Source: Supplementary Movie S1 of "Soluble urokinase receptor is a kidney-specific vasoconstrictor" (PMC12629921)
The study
The authors ask how suPAR, a soluble receptor of the innate immune system linked to kidney disease risk, acts on kidney blood vessels and glomeruli. They combine patient data, perfused pig kidneys and multiphoton imaging in living, anaesthetised mice.

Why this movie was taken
It is a representative recording from the mouse part, in a healthy control Sox2-Salsa6f mouse, whose kidney cells all express the calcium sensor GCaMP6f fused to tdTomato. Only GCaMP6f intensity is shown, in pseudocolour: purple-blue is low calcium, then green, yellow and red for high. Labels mark the glomerulus (G), afferent (AA) and efferent (EA) arterioles, macula densa (MD) and extraglomerular mesangium (EGM, arrow). A bolus of suPAR (50 ng in 50 µL saline) is given through the carotid artery during the recording; the on-screen word "suPAR" is taken to indicate the injection. Single panel. The methods give 526 ms per frame for 3 min, but whether this file keeps that timing is not stated; no clock or scale bar is visible in the two frames seen.

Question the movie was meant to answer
Does calcium in the cells of and around the glomerulus change after suPAR injection, and if so where, when and for how long?

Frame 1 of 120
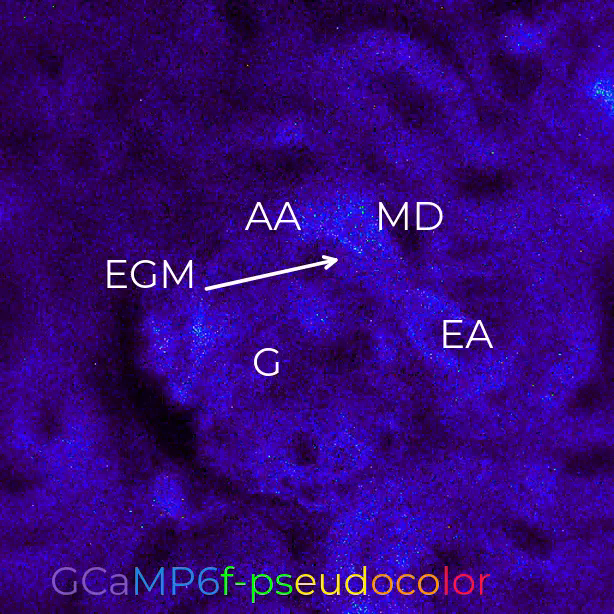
This kidney is at rest, before suPAR has been marked as given, and calcium is low in almost every cell, with GCaMP6f near the bottom of its scale. Blood enters the glomerulus through the afferent arteriole, is filtered across the capillary tuft into Bowman's space (probably the dark crescent along the tuft's edge, which holds fluid rather than sensor-bearing cells), and leaves by the efferent arteriole. From other work, the macula densa senses tubular salt and signals through the extraglomerular mesangium, whose gap-junction-coupled cells link it to the arterioles and the intraglomerular mesangium. Calcium matters here because its rise makes arteriolar smooth muscle and mesangial cells contract, setting glomerular flow and pressure, whereas in renin cells it restrains renin release.

The experiment asks whether circulating suPAR triggers calcium signals in this network, and where they begin. GCaMP6f is slightly brighter where the afferent arteriole, macula densa and extraglomerular mesangium meet, along the efferent arteriole, and in a patch at the tuft's edge. This may reflect modest resting activity, but without the tdTomato reference, denser cells or more sensor could look the same. One frame cannot reveal spontaneous oscillations, so the next frames must establish the baseline.

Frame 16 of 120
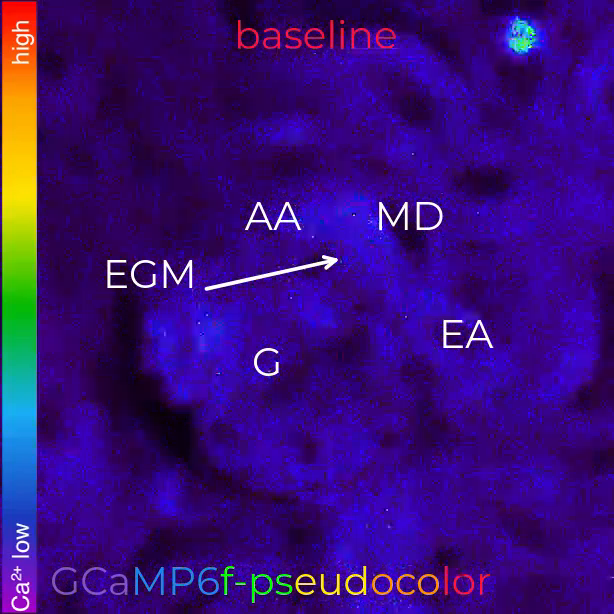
The glomerulus and its arterioles stay quiet through this marked baseline. Calcium remains low in the tuft, the afferent and efferent arterioles, the macula densa and the extraglomerular mesangium, and no wave crosses between them. The faintly brighter juxtaglomerular region and tuft edge persist without a clear pulse, which fits steady resting signal or denser sensor better than large spontaneous oscillations.

One small, rounded cell or compact cell cluster well outside the glomerulus does fire. Its GCaMP6f signal is low through frame 7, jumps by frame 9, is strongest around frames 10 to 13 and is falling by frame 16, while its neighbours stay low. That suggests local calcium release or entry that is not passed on. It may be a tubular or interstitial cell; its identity is not shown. A tubule edge beyond the macula densa, slightly raised when the movie opens, also settles over the first eight frames. Because this precedes the marked suPAR injection, it is spontaneous background activity, and it shows that the sensor can report a rise here. Isolated flashes later therefore cannot by themselves be credited to suPAR.

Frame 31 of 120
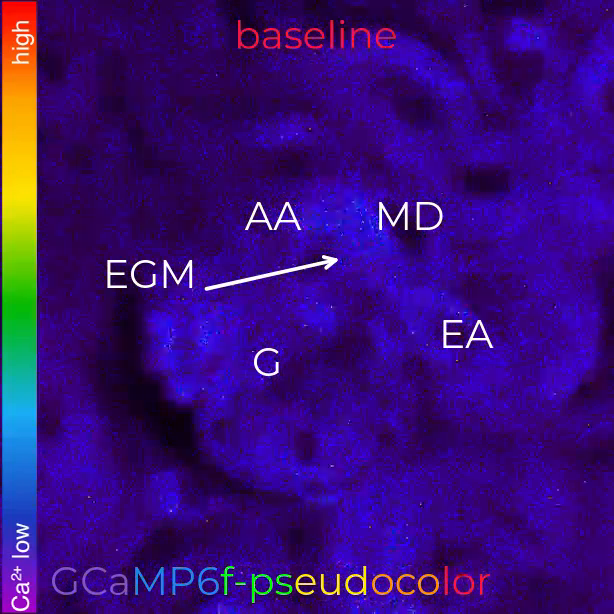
The cell outside the glomerulus that fired spontaneously now clears its calcium, while the glomerulus and its vessels stay at rest, still under the baseline label. GCaMP6f in that cell falls steeply from frame 16 to 19, then more slowly, and is close to its neighbours' level by about frames 23 to 26. It rose within about three frames but took roughly ten to recover from its peak, the usual shape of a transient: fast release or entry, then slower removal, probably by pumps returning calcium to the endoplasmic reticulum and out of the cell. It does not fire again by frame 31, and no adjacent cell follows, so the signal stayed local and the cell recovered.

In the tuft, arterioles, macula densa and extraglomerular mesangium, the faint signal varies no more than frame-to-frame noise. The baseline is therefore stable, so a strong, coordinated rise here after suPAR would stand out clearly.

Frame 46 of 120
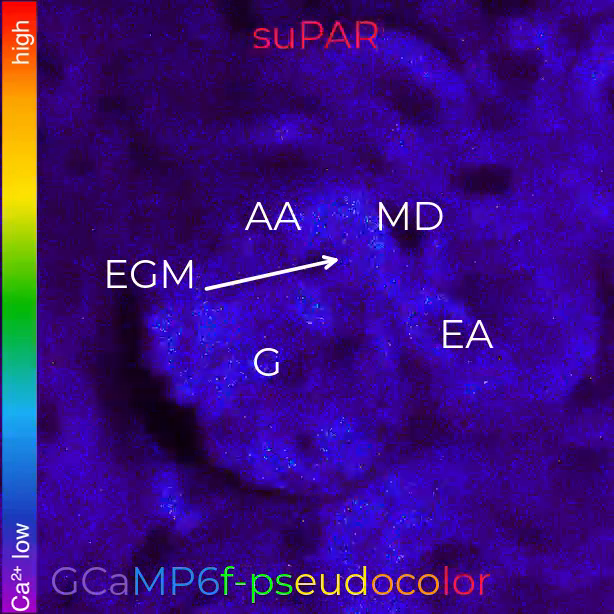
The efferent arteriole fires briefly by itself before suPAR: at frame 35 both of its walls brighten together into the light-blue range, fade at frames 36 to 37 and are near rest by frame 38. The signal takes the shape of the two walls and neither the mesangium nor the afferent side follows, so this is probably a short spontaneous calcium transient in contractile wall cells. The rest of the glomerulus and its vessels stay quiet to the end of the baseline (frame 44).

suPAR is marked from frame 45, and at frame 46 GCaMP6f steps up slightly across the tuft, the juxtaglomerular region, the efferent arteriole and the surrounding tubules at once, though every cell remains near the bottom of the scale. No single site leads and no wave starts. This could be the first, weak calcium rise as suPAR arrives with the blood, or a shift of the imaged plane caused by the bolus; Bowman's space stays equally dark, so a general change in gain is unlikely. The last baseline frame is a repeat, so real time across the injection may not be continuous. A saline bolus would be needed to separate suPAR from the injected volume.

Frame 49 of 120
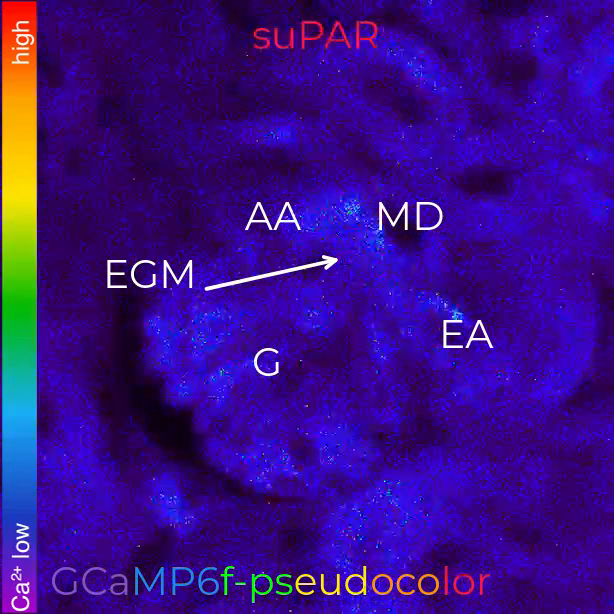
The whole tissue, rather than the glomerulus alone, keeps brightening slowly after suPAR. From frame 46 to 49 GCaMP6f rises by a similar, small proportion in the tuft, the juxtaglomerular cells and the tubules outside, so no glomerular cell type has yet responded on its own. Bowman's space stays dark, so the rise belongs to cells, but dark gaps are changing too: the lumen beside the macula densa begins to open while gaps in the tuft start to fill. Tissue moving through the plane, a mild general calcium rise, or both would fit.

One small spot on the efferent wall reaches light blue at frame 49, brighter than in the three frames before. It could be a local calcium rise in a wall cell like the spontaneous one before injection, but in a single frame it could equally be flicker or a cell moving into the plane.

The cells between the afferent arteriole and macula densa look brighter mainly because this area was already the brightest at rest. No wave links the arterioles, extraglomerular mesangium and tuft.

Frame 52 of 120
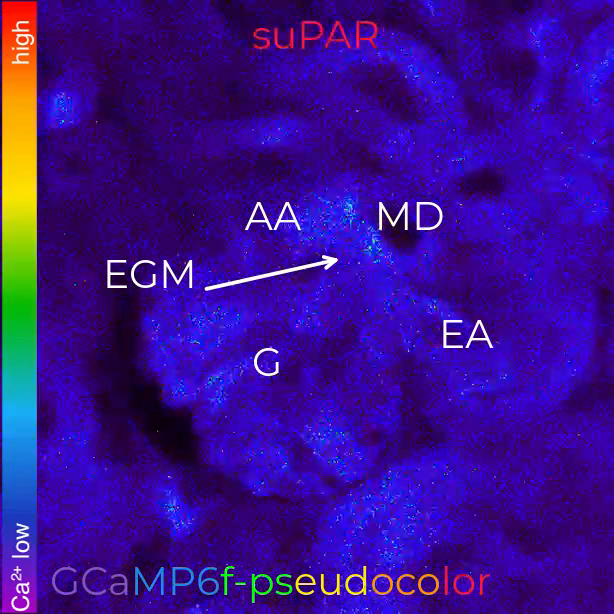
The glomerulus still shows no response of its own to suPAR, and the possible efferent-wall signal of frame 49 has not built up. That spot drops back at frame 50 and fades by frame 52, so flicker, a very brief transient or a small tissue shift explains it better than the start of a sustained calcium rise.

The slow, shared brightening continues. The cells beside the macula densa, the lobules of the tuft and the tubules outside are all higher by frame 52, and in about the same proportion. The cells beside the macula densa stand out because they started brightest, not because they rise faster. Structures also keep changing, with the lumen next to the macula densa wider and a dark gap in the tuft gone, so movement through the plane is contributing and a general calcium rise cannot be separated from it here.

Far outside the glomerulus, a small rounded cell or cluster brightens abruptly between frames 51 and 52. Because a similar isolated flash came before suPAR, this is probably spontaneous and cannot be credited to the injection. No wave connects it to the glomerulus.

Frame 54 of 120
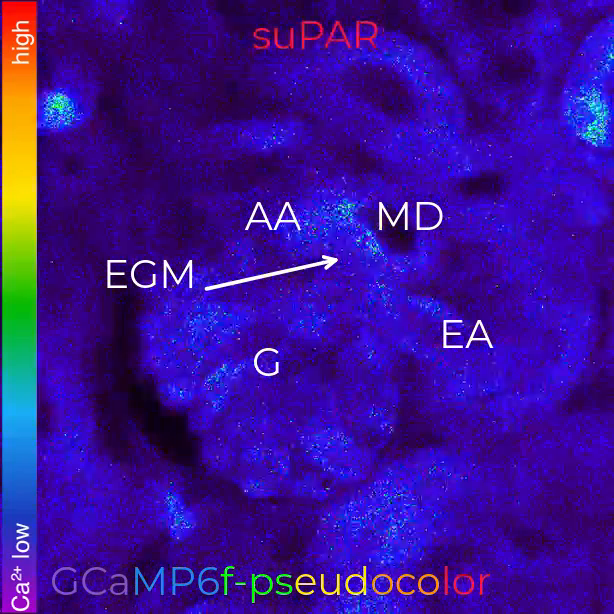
Two cells or small cell groups outside the glomerulus now raise calcium strongly, while the glomerulus itself has still not clearly responded. The one that began to brighten at frame 52 climbs into the green range by frames 53 to 54. A second, on the far side of the macula densa and probably in a tubule wall, jumps from near rest to a similar level between frames 52 and 53, then holds. Such a fast rise, far steeper than the slow brightening of the surrounding tissue, suggests release from stores or channel entry.

Nothing travels between them, so they seem to fire separately. Two near-simultaneous onsets soon after suPAR make pure coincidence less certain than I suggested at frame 52. A shared trigger, such as suPAR or altered flow from the bolus, is possible, but spontaneous firing remains a good explanation.

Beside the macula densa, two spots look brighter, one toward the afferent arteriole and one along the lumen. They rise no more steeply than the tuft and the tissue around them, so they do not yet mark a local beginning.

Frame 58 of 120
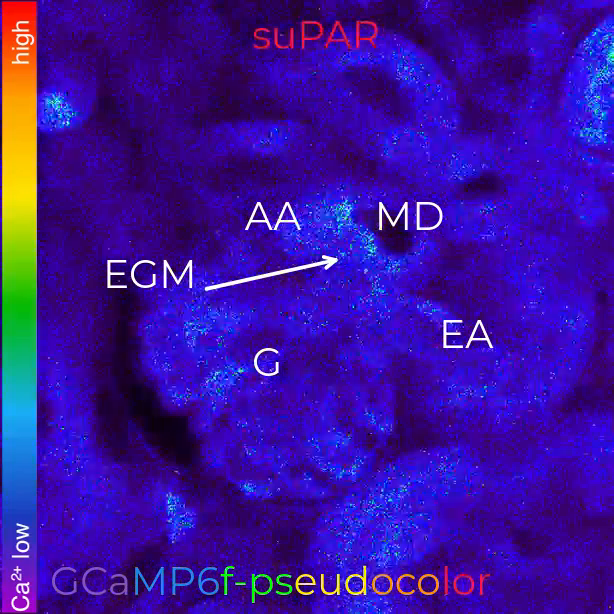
The vascular pole still has no calcium signal that clearly separates it from the rest of the tissue. By frame 58 the cells where the afferent arteriole, macula densa and extraglomerular mesangium meet are brighter than at rest, and a faint signal continues toward the efferent arteriole's root, but tuft lobules and tubules have risen almost as much. Only the efferent root and the afferent side of the junction are slightly ahead. The lumen beside the macula densa is now wide and dark while other gaps fill in, which points to the plane moving through the tissue; a wider tubule would also open the lumen. A mild, general calcium rise could be present as well, but without the tdTomato reference it cannot be told apart from this movement.

Outside the glomerulus, the small rounded cell or cluster is already clearing calcium, fading from frame 54 to 58 like the baseline transient, though more slowly. The probable tubule wall is also past its peak, and its signal now extends along the wall. Neighbouring epithelial cells may be joining in, although a plane shift could expose more of the wall. Neither event can be assigned to suPAR yet.

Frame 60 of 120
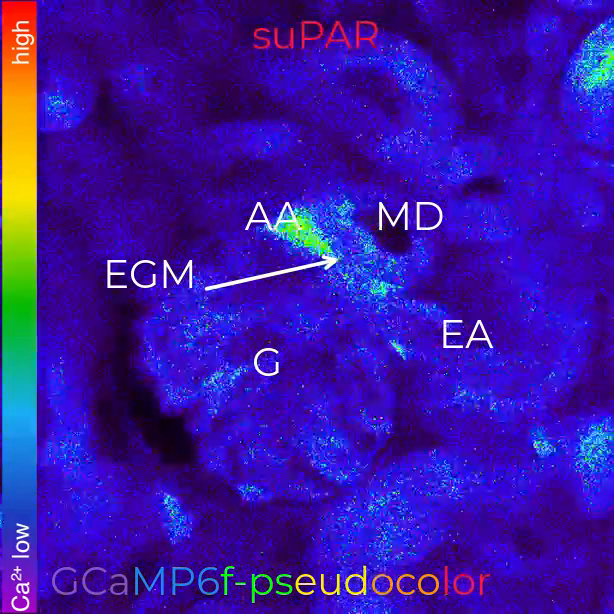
The extraglomerular mesangium and the cells at its afferent end now fire the first strong calcium signal in the glomerular network after suPAR. At frame 59 GCaMP6f steps up in the mesangium on either side of the arrow tip and toward the efferent root. One frame later the afferent side jumps into the green-yellow range and becomes the brightest site, forming with the mesangium a band from the afferent arteriole toward the efferent root. The strip lining the macula densa shows no such step. So fast a rise, against only a slow drift in the surroundings, suggests store release or channel entry. The brightest cells lie between the afferent label and the arrow tip, so they may be extraglomerular mesangium, renin cells or muscle of the terminal arteriole. Mesangial signal coming first fits gap-junction spread toward the arteriole, but a one-frame lead is short, and suPAR acting on each directly would fit too.

A sliver between the tuft and efferent arteriole lights up at frame 60, perhaps one cell of the vascular pole; the tuft only shares the slow general rise. Outside, two further cells or groups brighten over frames 59 to 60. Activity is becoming widespread, and the bolus itself could be the trigger.

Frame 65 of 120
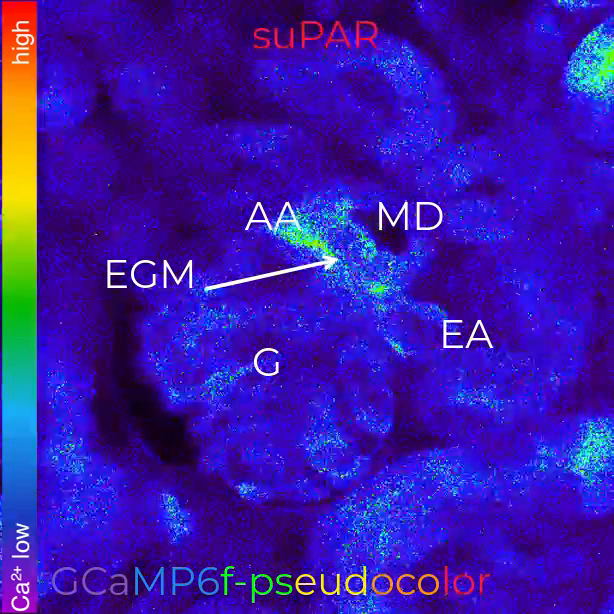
The afferent-side cells hold their calcium high after suPAR, and the extraglomerular mesangium next to them stays raised at a lower level. GCaMP6f at the afferent side dips at frame 61, is highest at frame 63 and stays raised at 65, so this is no single brief spike. Continued entry or repeated store release could sustain it. The dips may be oscillations, but the sliver near the efferent arteriole also fades at frames 61 to 62 and returns at 63, so tissue movement probably contributes.

The mesangium peaks at frame 61, when a continuous band joins the afferent side to the efferent root, and then settles. A cell at the efferent root becomes a distinct, steady signal by frames 63 to 65. Recruitment of the band over about two frames fits gap-junction coupling, though no sharp front is resolved. The strip lining the macula densa rises no more than the tissue in general, so the signal does not appear to involve the macula densa cells themselves. The tuft likewise follows only the slow shared rise. If this calcium drives contraction, the arteriole should narrow, but the afferent lumen cannot be followed in this plane.

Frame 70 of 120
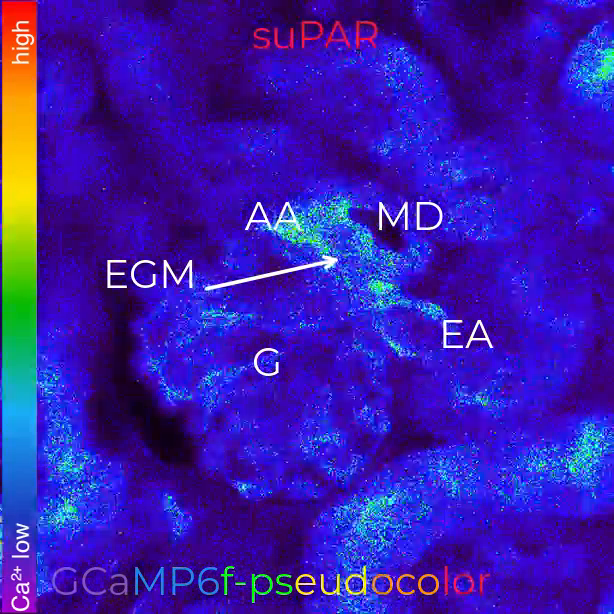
The calcium response now spans the vascular pole, from the afferent side through the extraglomerular mesangium to the root of the efferent arteriole. The afferent-side cells peak again at frame 66, then settle at a lower but still raised level. Meanwhile the efferent root climbs to its own highest level around frame 68, and a thin signal extends from it along the efferent wall from frames 67 to 68 and stays there to frame 70. The order, mesangium and afferent side first and efferent root later, fits spread through gap-junction-coupled mesangial cells. Direct action of suPAR with slower efferent onset would look similar, and no sharp front is visible. Farther out, the efferent wall gains little beyond the general brightening, so the plane reaching the wall may explain part of that extension.

The sliver near the efferent arteriole lengthens by frames 69 to 70, so it is probably part of the same vascular-pole response, although movement still affects it. The tuft brightens gradually along its lobules, but only in step with the tissue outside it, so it shows no response of its own. No arteriolar narrowing can be judged while the plane is shifting.

Probable tubule segments on two sides of the glomerulus, already drifting upward, brighten faster from about frame 67, so calcium activity is not confined to the vascular pole.

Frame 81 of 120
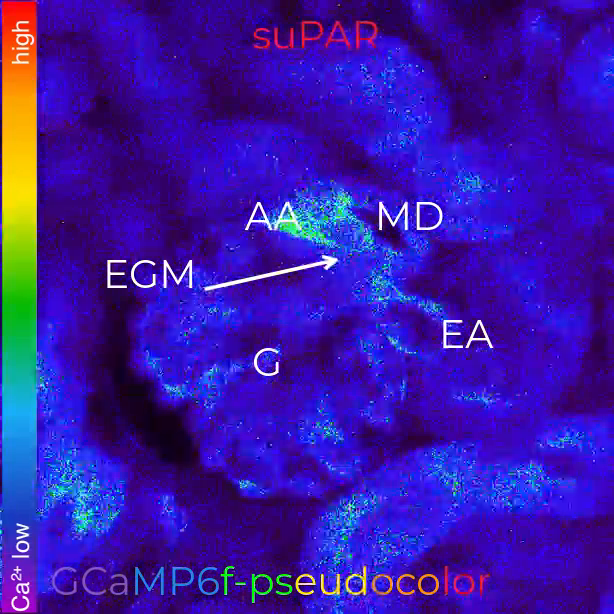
Tubule segments beside the glomerulus now run through a calcium transient, while the vascular pole sustains its response. In the probable tubule below the tuft, GCaMP6f rises at two separate stretches, and the one farther from the tuft appears to travel. Its far end has been active since frame 60; the adjoining wall brightens over frames 72 to 76, and the next block is strongest at frame 76 and stays lit as the far end fades at frame 78. This fits cell-to-cell spread through the epithelium, perhaps by released ATP or coupling, though staggered independent firing is possible. The stretch nearer the tuft and a segment across Bowman's space peak around frames 75 to 76, and all are much weaker by frame 81. Such close timing in separate segments hints at a shared trigger, such as flow or suPAR, and the general brightening of the tissue also crests near frame 74.

The afferent-side cells stay raised throughout, and around frames 79 to 82 the signal broadens toward the macula densa, where cells next to its lumen now rise beyond their surroundings. The efferent root and nearby mesangium weaken slowly. Prolonged calcium suggests continuing entry or repeated release, and could support constriction, but the afferent lumen cannot be followed. The tuft only follows the general rise and fall.

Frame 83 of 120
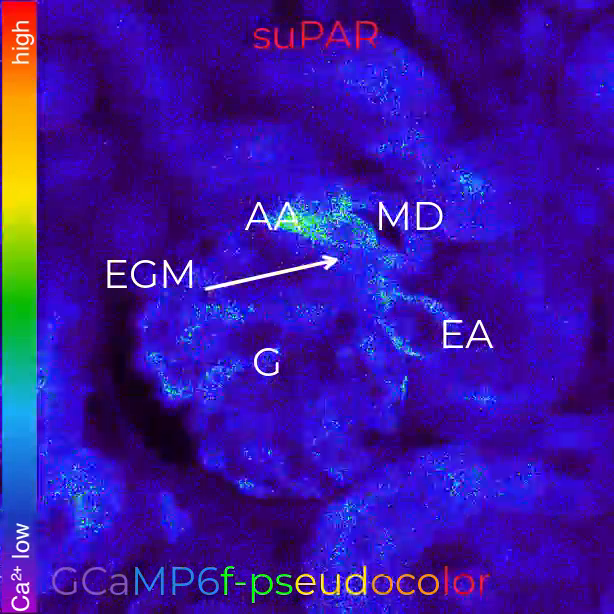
The vascular pole sustains its calcium response while the tubule segments beyond the tuft quiet down. The afferent side of the extraglomerular mesangium is still the strongest site, although its raised area shrinks somewhat by frame 83. Continuing entry or repeated release probably keeps its cells active, whereas the tubular epithelium returns calcium toward rest.

The efferent signal persists as two thin strands around a dark space, and the lower one is clearer by frame 83. They are probably opposite walls of the arteriole around its lumen, so the "sliver" I described earlier may be efferent wall rather than a separate cell. Neither strand shows clear narrowing.

In the tubule below the tuft, several stretches still raised at frame 81 drop together by frame 82 and stay low. Recovery was under way, but so abrupt a shared fall, with a tuft patch vanishing at the same moment, suggests a plane shift adds to true clearance. The tuft keeps only weak signal along some lobules.

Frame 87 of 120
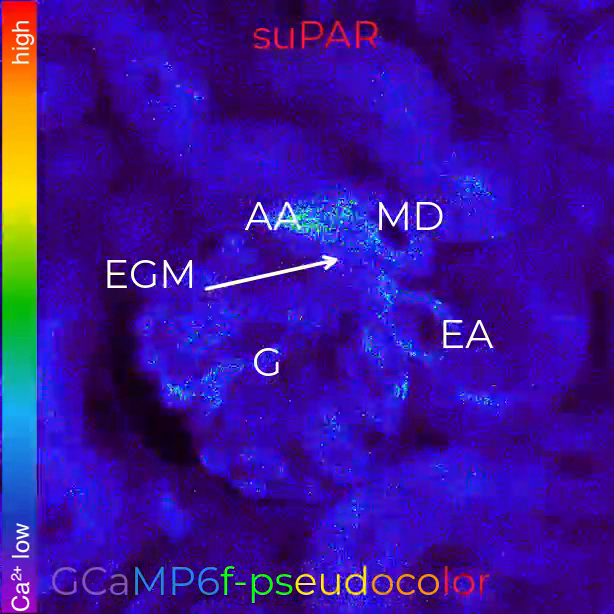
The afferent-side cells begin to lower their calcium, though they remain the most active site in the glomerular network. GCaMP6f there steps down from the green-yellow range at frame 83 to mostly cyan-green by frames 85 to 87, while the active patch keeps roughly the same extent. The whole tissue is dimming too, but these cells fall faster than their surroundings. That favours a real fall in calcium on top of any plane shift: entry or release is probably weakening, so pumps are gaining on it. The earlier dips recovered, so this could still be a trough in a slow oscillation.

The efferent walls and root fade more slowly, roughly in step with the surrounding tissue, and the mesangium between the arterioles stays only weakly raised. In the tuft, the lobule facing the vascular pole dims while one near Bowman's space keeps a faint signal. Surrounding tubule segments also decline, apart from a faint, brief brightening in one beyond the afferent arteriole. This broad decline fits a fading response, although the returning plane probably contributes. The afferent lumen cannot be followed, so narrowing cannot be judged.

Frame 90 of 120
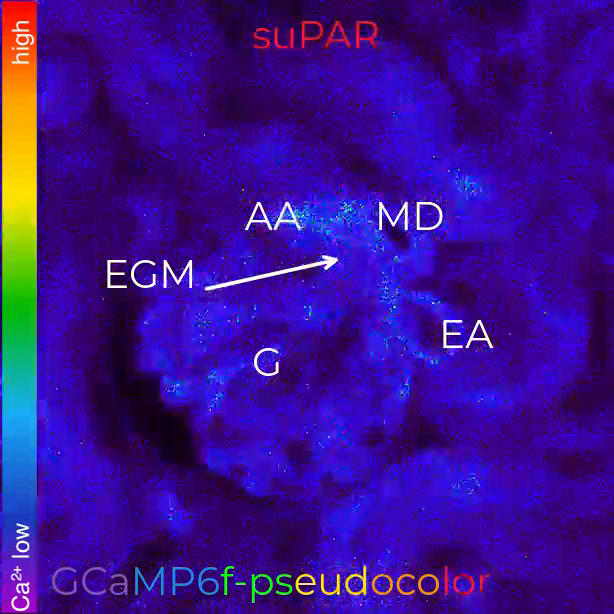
The afferent-side cells are now clearing most of their calcium, ending about 30 frames of raised signal since they fired at frame 60. GCaMP6f there drops stepwise from mid-scale at frame 87 to two weaker foci by frame 89, and only low, scattered signal remains at frame 90, when these cells exceed their surroundings about as little as they did just before firing. This fall over successive frames strengthens the reading of real recovery over the slow-oscillation trough I allowed at frame 87, though a later rebound could still reverse that. Probably entry or store release has weakened, so pumps now outpace it. Why it weakens is not shown; suPAR washing out or receptor desensitisation would both fit.

The efferent walls and adjoining mesangium lose less, keeping a faint signal, so the vascular pole is becoming more uniform. The tuft stays weak and patchy. Nearby tubule also dims, so a plane shift may exaggerate the decline. A faint spot in the tubule below the tuft is too weak to call a new transient.

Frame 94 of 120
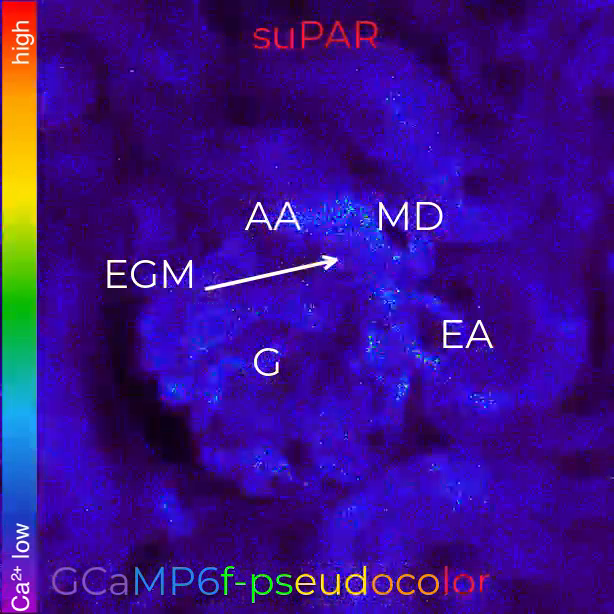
The afferent side of the vascular pole has stopped recovering quickly and settles near its resting relation to the tissue, while the efferent side lags. GCaMP6f in the afferent-side cells falls a little further after frame 90, with a slight lift at frame 93 that is gone by frame 94, so there is no rebound. This supports real recovery over a slow-oscillation trough. They still look brighter than their neighbours, but they did so at rest, and what remains is shared with the rest of the field, so little of it need be lingering suPAR-evoked calcium.

The efferent root and the arteriole's lower wall keep a faint signal beyond that of the surrounding tissue while the upper wall dims by frames 93 to 94. That fits weak residual entry or slow clearance on the efferent side, and no new wave starts from it.

In the tuft, small spots beside the efferent root and near Bowman's space flicker at low level, without a coordinated rise. Neither arteriole narrows visibly, and the surrounding tubules stay quiet.

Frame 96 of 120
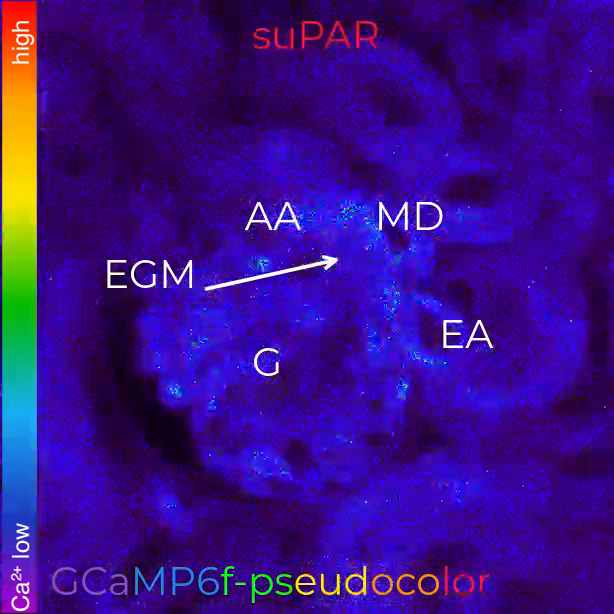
The afferent side of the vascular pole drifts closer to its resting calcium level, with no sign of a second response to suPAR. GCaMP6f there lifts slightly at frame 95, then shrinks to one small focus beside the macula densa by frame 96. The lift is no larger than the one at frame 93, so it is probably flicker or slight movement around a low residual level, with calcium removal still matching or exceeding entry.

The efferent root and both arteriolar walls keep their faint signal, and the lumen between them shows no clear narrowing.

At the tuft's edge near the afferent arteriole, a small spot appears at frame 96. It could be a local calcium rise in one cell, but a single frame cannot separate that from a cell entering the plane. The tubule beyond the macula densa, faintly raised at frame 94, dims abruptly by frame 95 as a dark space opens within it, so a plane shift probably contributes.

